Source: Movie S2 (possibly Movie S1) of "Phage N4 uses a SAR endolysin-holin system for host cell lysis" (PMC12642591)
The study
The authors characterise the genes that phage N4 carries for host cell lysis in Escherichia coli, using plasmid expression, complementation, phage mutants and microscopy.

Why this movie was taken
It is part of the basic description of single cells infected with wild-type phage. E. coli MG1655 was infected with N4 wild type at a multiplicity of infection of 5 and shaken at 37°C. About 180 min after infection, cells were put straight from the culture on a slide under a coverslip and filmed in a time series with a 100× oil phase-contrast (Ph3) objective. There is no fluorescent marker. Single panel with one cell; scale bar 5 µm. The printed clock runs from 0 to 30.049 with no unit shown, probably seconds; the video is rendered at 11 frames per second.

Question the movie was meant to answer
How do the shape and appearance of an individual infected cell behave over time at this stage of infection?

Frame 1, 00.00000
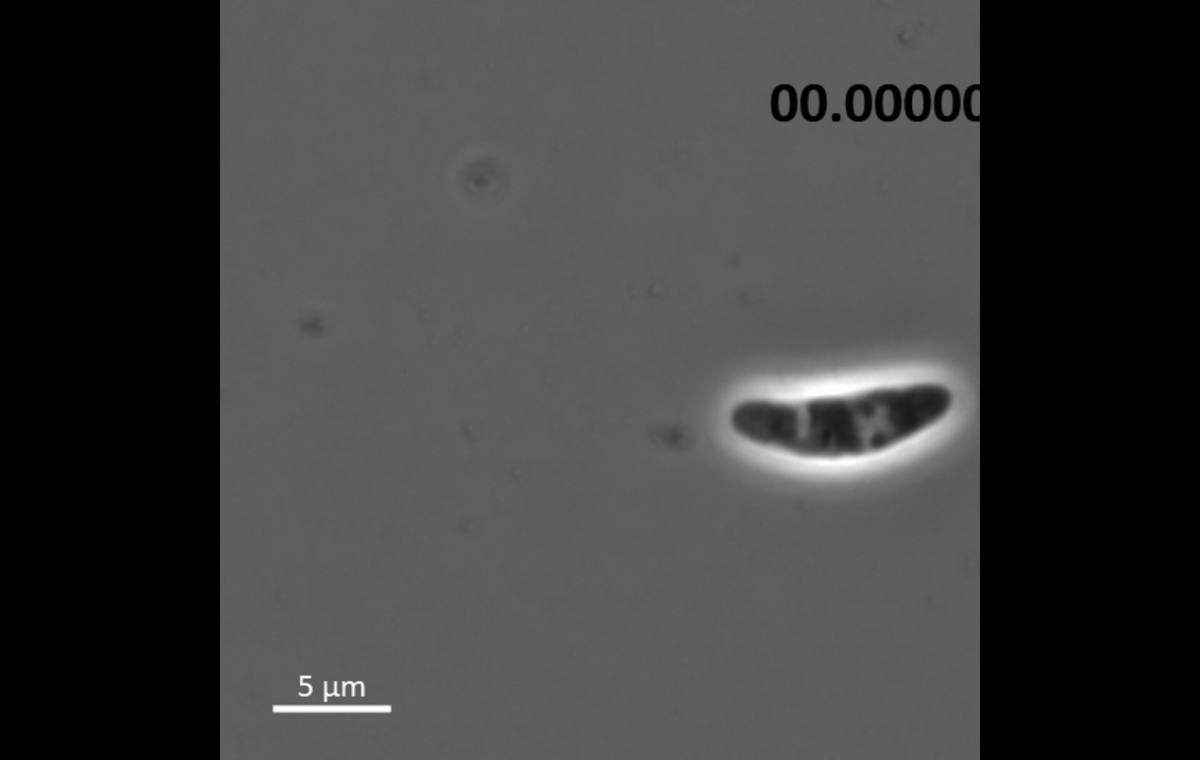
This is a single *Escherichia coli* cell about three hours into infection with phage N4. Its rod shape normally comes from the peptidoglycan wall, a mesh that resists turgor between the inner and outer membranes. From other work, N4 injects its own RNA polymerase with its DNA, and the host becomes a long-lived factory that can make thousands of virions because lysis is delayed. Release from a Gram-negative host generally needs three steps: a holin compromises the inner membrane, an endolysin cuts the wall, and spanins disrupt the outer membrane. The movie asks how one late-stage cell's shape and density change as this programme runs.

The cell has not lysed. Its interior is still strongly phase-dark, so it retains dense cytoplasm behind a largely intact envelope. It is already abnormal, however: roughly 9 µm long, curved, and swollen to more than 2 µm across the middle, while both ends stay narrower. That suggests continued growth without division, and probably a wall weakened near midcell, although one frame cannot show when this arose. A narrow pale band and a broader irregular pale patch mark regions of lower dry mass. They could be DNA-rich zones, fluid-filled spaces or membrane retraction; phase contrast alone cannot distinguish these.

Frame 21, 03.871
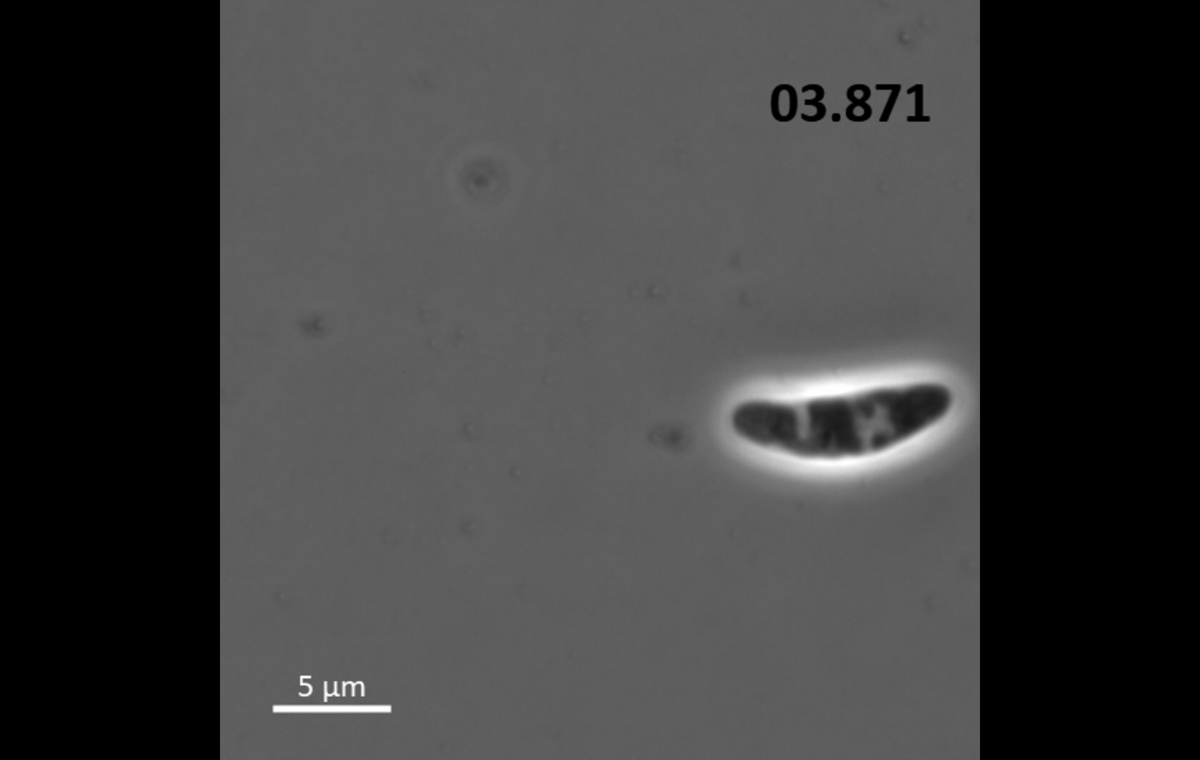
The infected cell holds steady over this interval, about 4 s if the clock is in seconds. Its curved, mid-swollen outline keeps the same length and width and its interior stays phase-dark, so the envelope is still retaining most of the dense cytoplasm. Any wall weakening has not progressed to visible bulging or rupture.

The persistence of the pale band and patch is informative. In healthy *E. coli*, free proteins diffuse across a micrometre in well under a second, so a simple local dilution of cytoplasm should have blurred away. Something probably keeps dense material out of these regions: a membrane boundary around a fluid-filled or periplasmic space, or a compact DNA-rich zone that excludes ribosomes. A crowded or gelled cytoplasm that barely flows is another possibility. The slight differences in the patch's edges are too small to show that it is growing.

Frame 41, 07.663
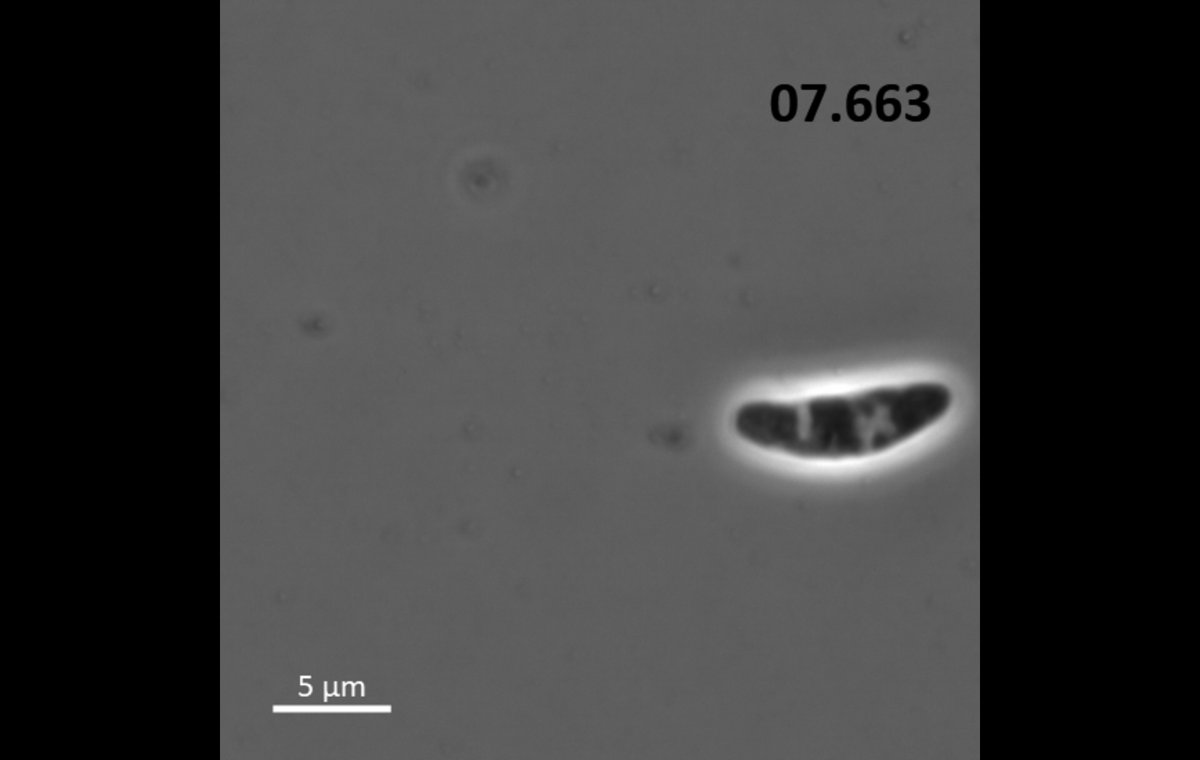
The infected cell still holds its contents, but it may be starting to shorten. The pole nearest the narrow pale band draws in by roughly 0.1 to 0.15 µm, mostly in the last second or two if the clock is in seconds, while the far pole stays put. The change is only 1 to 2% of cell length, so a slight tilt could also explain it; later frames must show whether it continues.

If real, one likely cause is falling turgor. Turgor keeps the *E. coli* wall elastically stretched, so ion leakage through a compromised inner membrane would let it relax. Wall remodelling by endolysin could also change the shape, but no new bulge appears. The interior remains phase-dark, so bulk cytoplasm has not escaped.

The pale band and patch keep their basic pattern, strengthening the case that a barrier, compact DNA or stiff cytoplasm maintains them.

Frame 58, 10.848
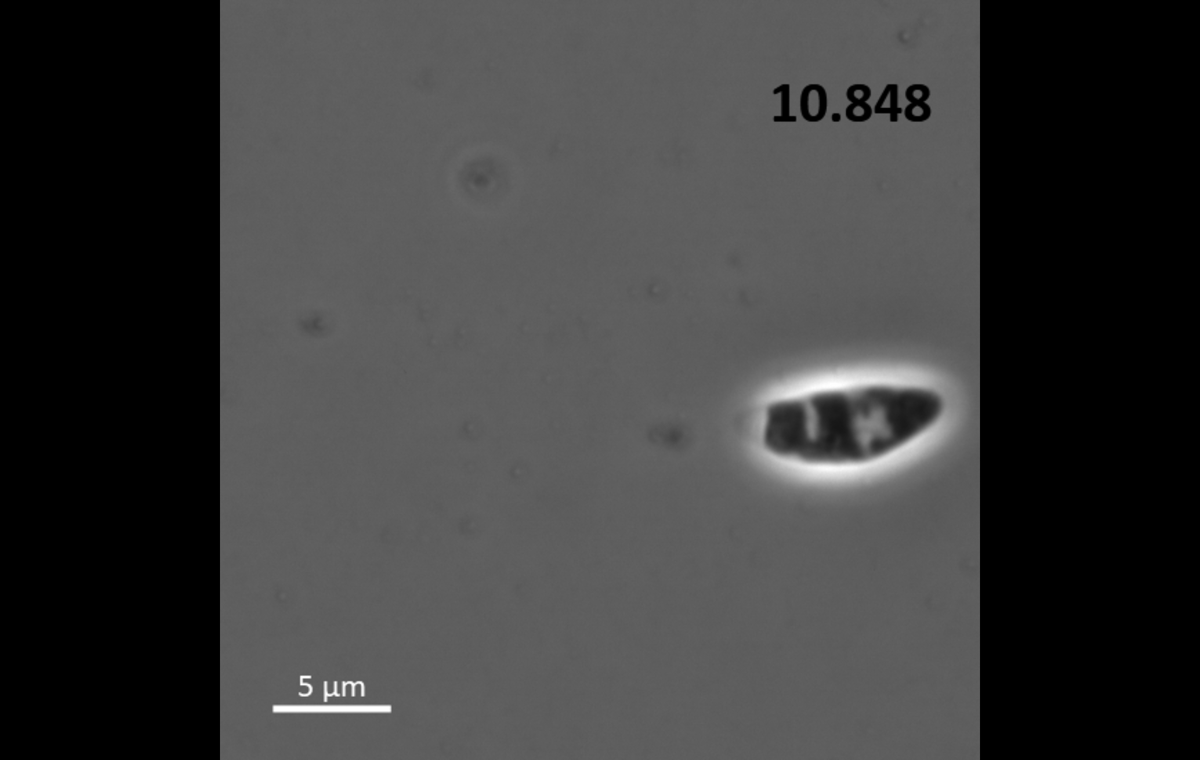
The infected cell is now losing its rod shape, so the shortening suspected earlier is real and accelerating. It goes from about 9.1 to 7.5 µm, with the fastest change in the last second if the clock is in seconds. Most of the retraction is at the pole near the narrow band, which turns blunt, while midcell widens from about 2.2 to 2.6 µm. The cell therefore does not shrink: if it is roughly round in section, its volume rises by about 15%, and the interior stays phase-dark. That argues against the falling turgor I proposed and favours a wall giving way under pressure, probably cut by endolysin. From other work, N4's endolysin is a muramidase with a signal-anchor-release sequence. Cells lysed by phage P1, which uses that type with a pinholin, also shorten and thicken first, whereas lambda-infected cells mostly balloon at one end (PMC9025707). The lopsided retraction here is less even than simple rounding.

A faint outline now lies beyond the blunt pole. It may be outer membrane left behind as the dense body withdraws, or a small bleb. The pale regions travel with the cytoplasm, so they belong to it.

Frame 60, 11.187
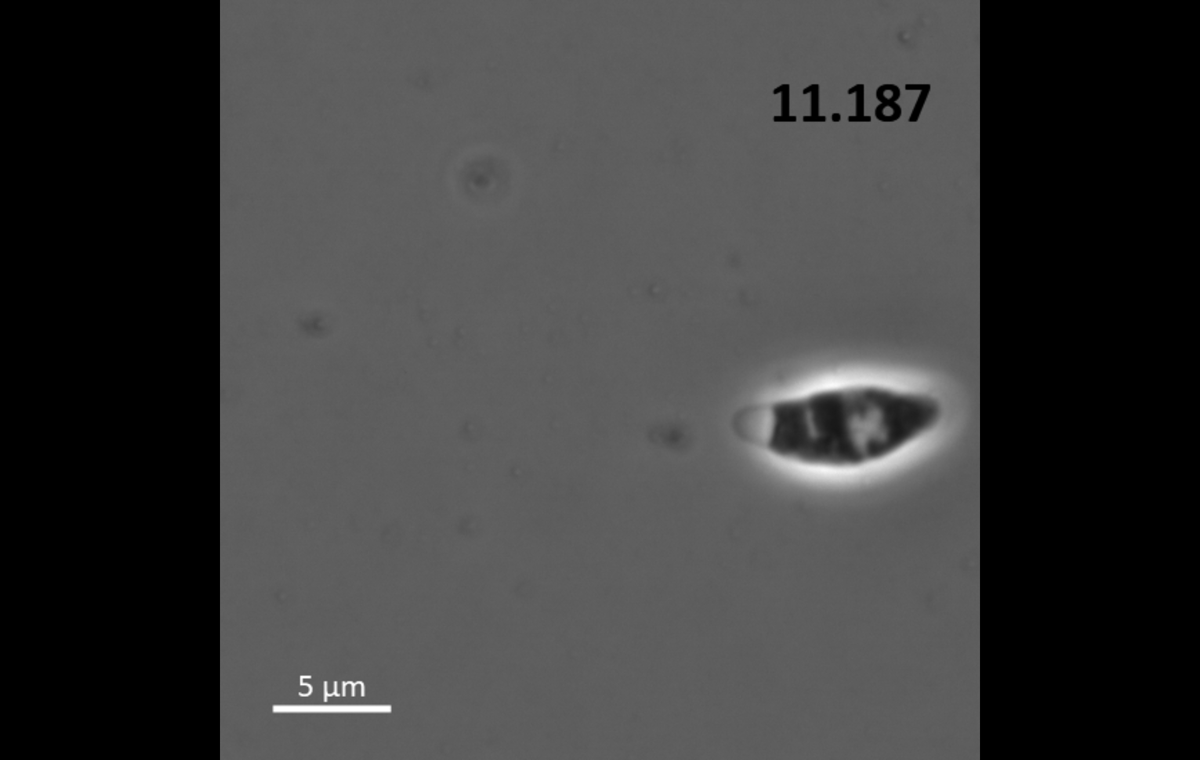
The dense cell body is pulling out of one pole of its own envelope. The outline suspected earlier is now a clear rounded cap, about 1.6 µm long and almost empty of dry mass. Its tip lies close to where the pole began and moves little, which favours envelope left behind over a newly inflated bleb. The cap is probably outer membrane enclosing fluid, perhaps with some peptidoglycan still keeping its shape.

This corrects my last note: the dense body has shortened, now to about 7.1 µm, but the whole envelope still spans nearly 8.7 µm. The protoplast is probably rounding up as its attachment to the wall fails. Plasmolysis-like water loss could also open such a gap, but the widening midcell fits endolysin damage better.

The opposite pole is tapering, so reshaping now reaches both ends. The narrow pale band is thinning, perhaps squeezed as the body compacts. Most cytoplasm remains phase-dark, so lysis is not complete.

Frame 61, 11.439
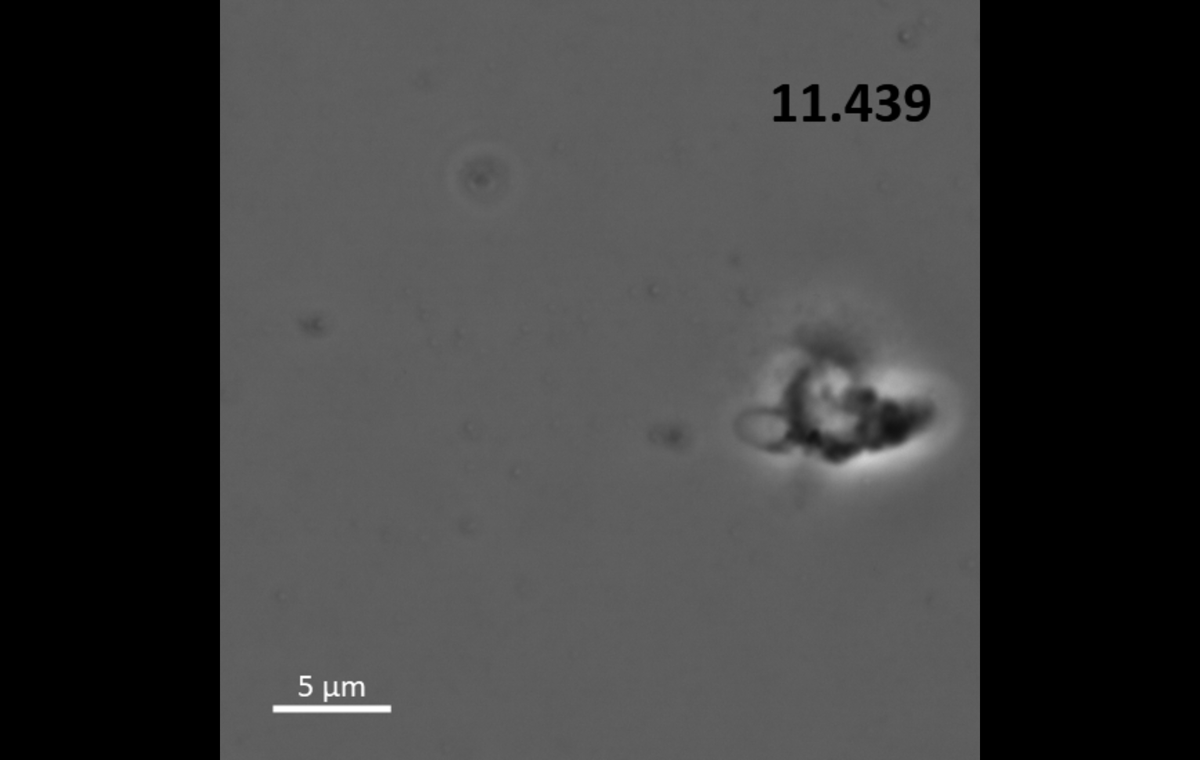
The infected cell bursts. Within about 0.25 s, if the clock is in seconds, the envelope fails along one flank of the swollen midcell and contents spill out, with a diffuse plume reaching roughly 3 µm beyond the former cell edge. A much fainter wisp also appears off the other flank, where the cap joins the body, so a second small leak, or a tear running part way round the cell, is possible. The middle of the cell loses much of its phase-dark density, so this is bulk cytoplasm escaping, presumably with virions too small to resolve here.

Such abrupt ejection suggests that the cell still held internal pressure, which further weakens my early idea that turgor loss drove the shortening. Probably endolysin had weakened the wall until the outer membrane could no longer hold the load, with or without spanin action; one burst cannot separate these.

The empty polar cap did not break. It persists as a rounded, outlined compartment, as expected for membrane enclosing fluid. Clumped dense material remains along the opposite flank and in the far pole, so emptying is incomplete and that cytoplasm is probably stiff or still enclosed.

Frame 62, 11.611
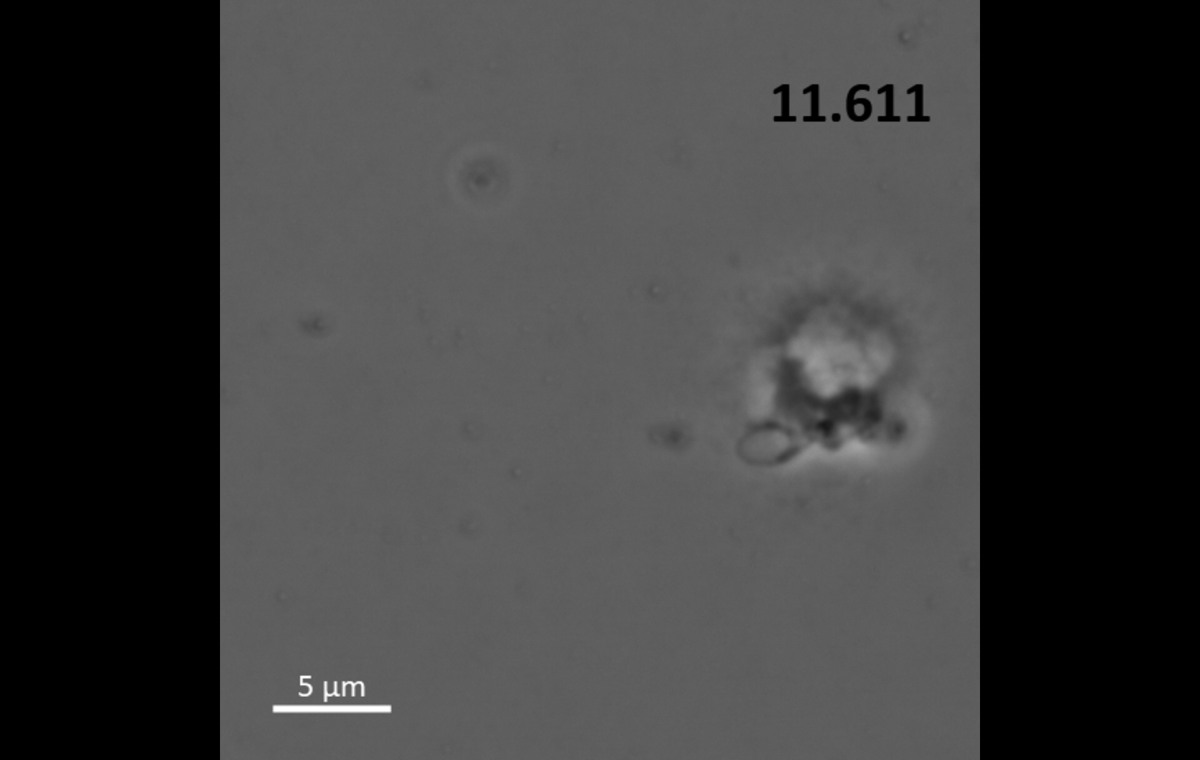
The burst is now emptying the rest of the infected cell, including the far pole. In under 0.2 s, if the clock is in seconds, the expelled cloud's front advances nearly 2 µm and the cloud widens to more than 4 µm. It has no sharp outline, unlike the polar cap, so it is probably unconfined cytoplasm rather than a membrane balloon. Its pale, textured centre may be spreading DNA and other large material, though phase halos could contribute. Small proteins would disperse quickly, so the visible cloud probably consists of slower material such as ribosomes, DNA and virions.

The tapered pole collapses toward the breach by over 1 µm, leaving a small dense knob. My earlier idea that its contents were stiff or enclosed was at best temporary; most were only slower to leave. The remaining wall is evidently too flexible to hold the rod shape at the moment the contents rush out; the collapse alone does not show whether that wall has been destroyed or only bent by the outflow.

The empty cap stays closed and attached, swinging slightly away from the plume, perhaps through recoil.

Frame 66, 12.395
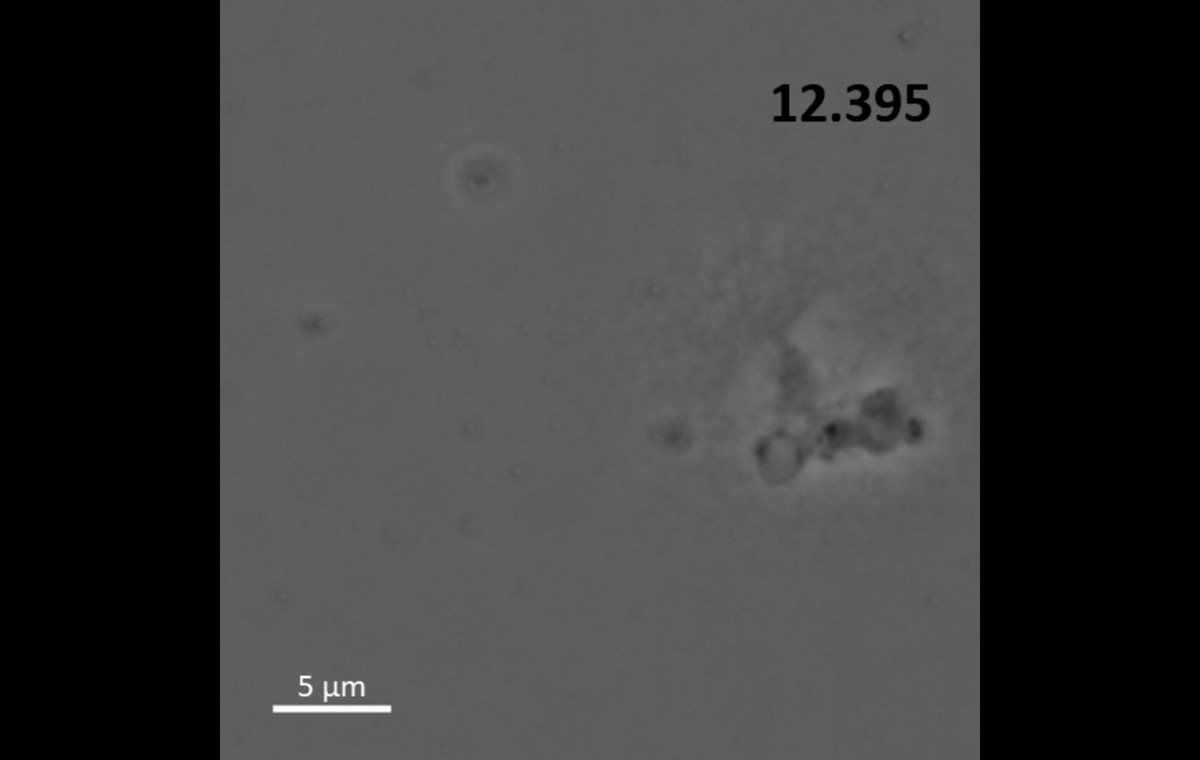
The burst is over: its products are dispersing, and the envelope remnant is springing back out. Within about 0.8 s, if the clock is in seconds, the dense front of the cloud fades into faint mottling around the cell. This looks like a jet that has lost its drive and is now spreading by diffusion. Ribosomes and virions should travel several micrometres in water in that time, so their fast dilution is expected. Some mottling could be virions, but this contrast cannot identify them. A dark streak beside the breach fades more slowly, probably tangled DNA or membrane-bound debris.

The far pole, which had collapsed toward the breach, moves back outward by about 0.8 µm, so the remnant lengthens to about 7.3 µm. Loose membrane would have no reason to re-extend; partly cut peptidoglycan that was bent by the outflow probably recoils elastically, though membrane tension could help.

The empty cap swings round and becomes a blunter oval, about 2.3 by 2.0 µm, with a dark patch on its outer edge. Its loss of the original pole shape suggests soft membrane, perhaps with wall still attached at that patch. The rest of the cell is a chain of rounded bodies, one about 1.8 µm wide with a darker rim; membranes could be resealing around residual cytoplasm.

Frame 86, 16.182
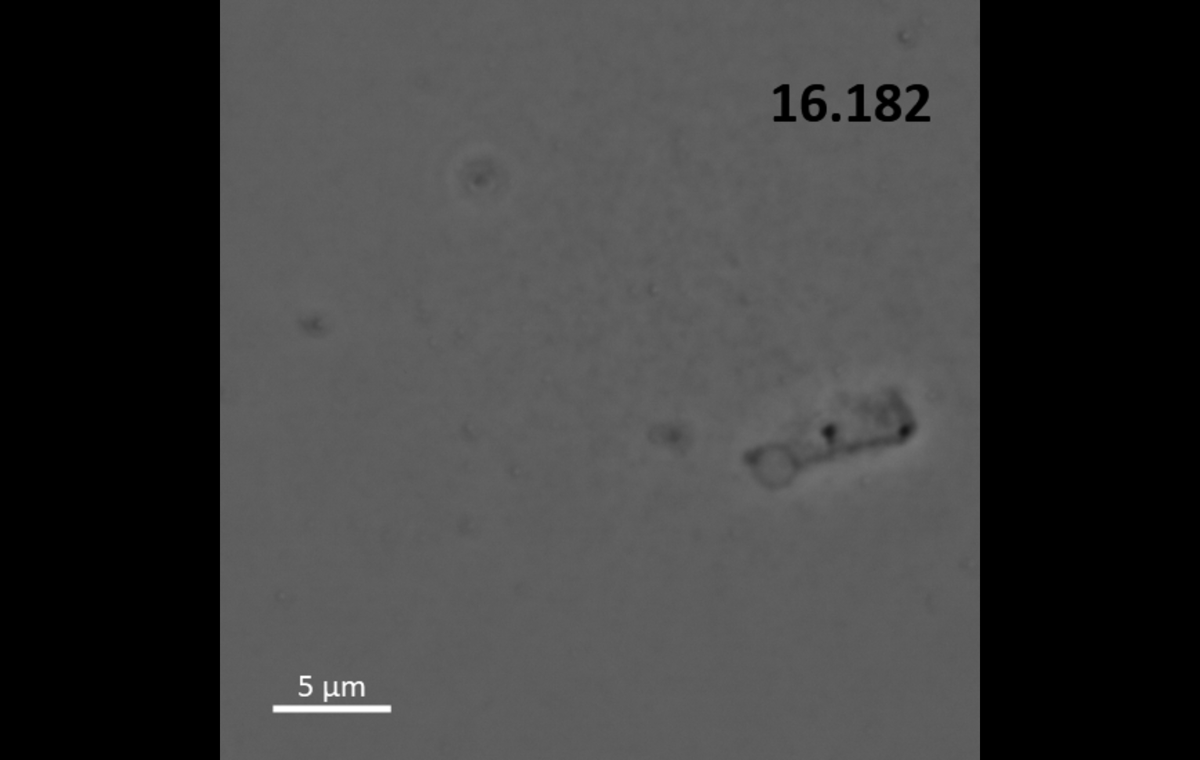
The lysed cell is now draining to an envelope ghost. The last of the cloud and the streak beside the breach fade over about 2 to 3 s, if the clock is in seconds. The streak therefore probably was not membrane-bound debris; loosely packed cytoplasm or DNA spreading out, or drifting out of focus, fits better.

The far pole first completes its recoil, taking the ghost to about 8 µm, close to the whole envelope's 8.7 µm before the burst, then eases back to about 7.6 µm. Meanwhile the flank opposite the breach straightens into a thin dark line from the cap to the far pole, and the far end regains a blunt, rod-like outline. Free membrane would tend to round up, so a sheet of partly cut peptidoglycan probably still stiffens this side and springs back once the outflow stops. The larger rounded body loses its edge and becomes pale and ragged, which argues against the resealing vesicle I suggested: it stayed open and kept leaking.

The cap, about 2 µm across, becomes almost round and nearly empty, but a dark corner on its outer edge stays drawn out, as if membrane were still fastened to a scrap of old wall. A few submicrometre specks appear beside the cap and drift off, perhaps shed vesicles. Dense knobs at midcell and the far pole may be protein aggregates or folded membrane.

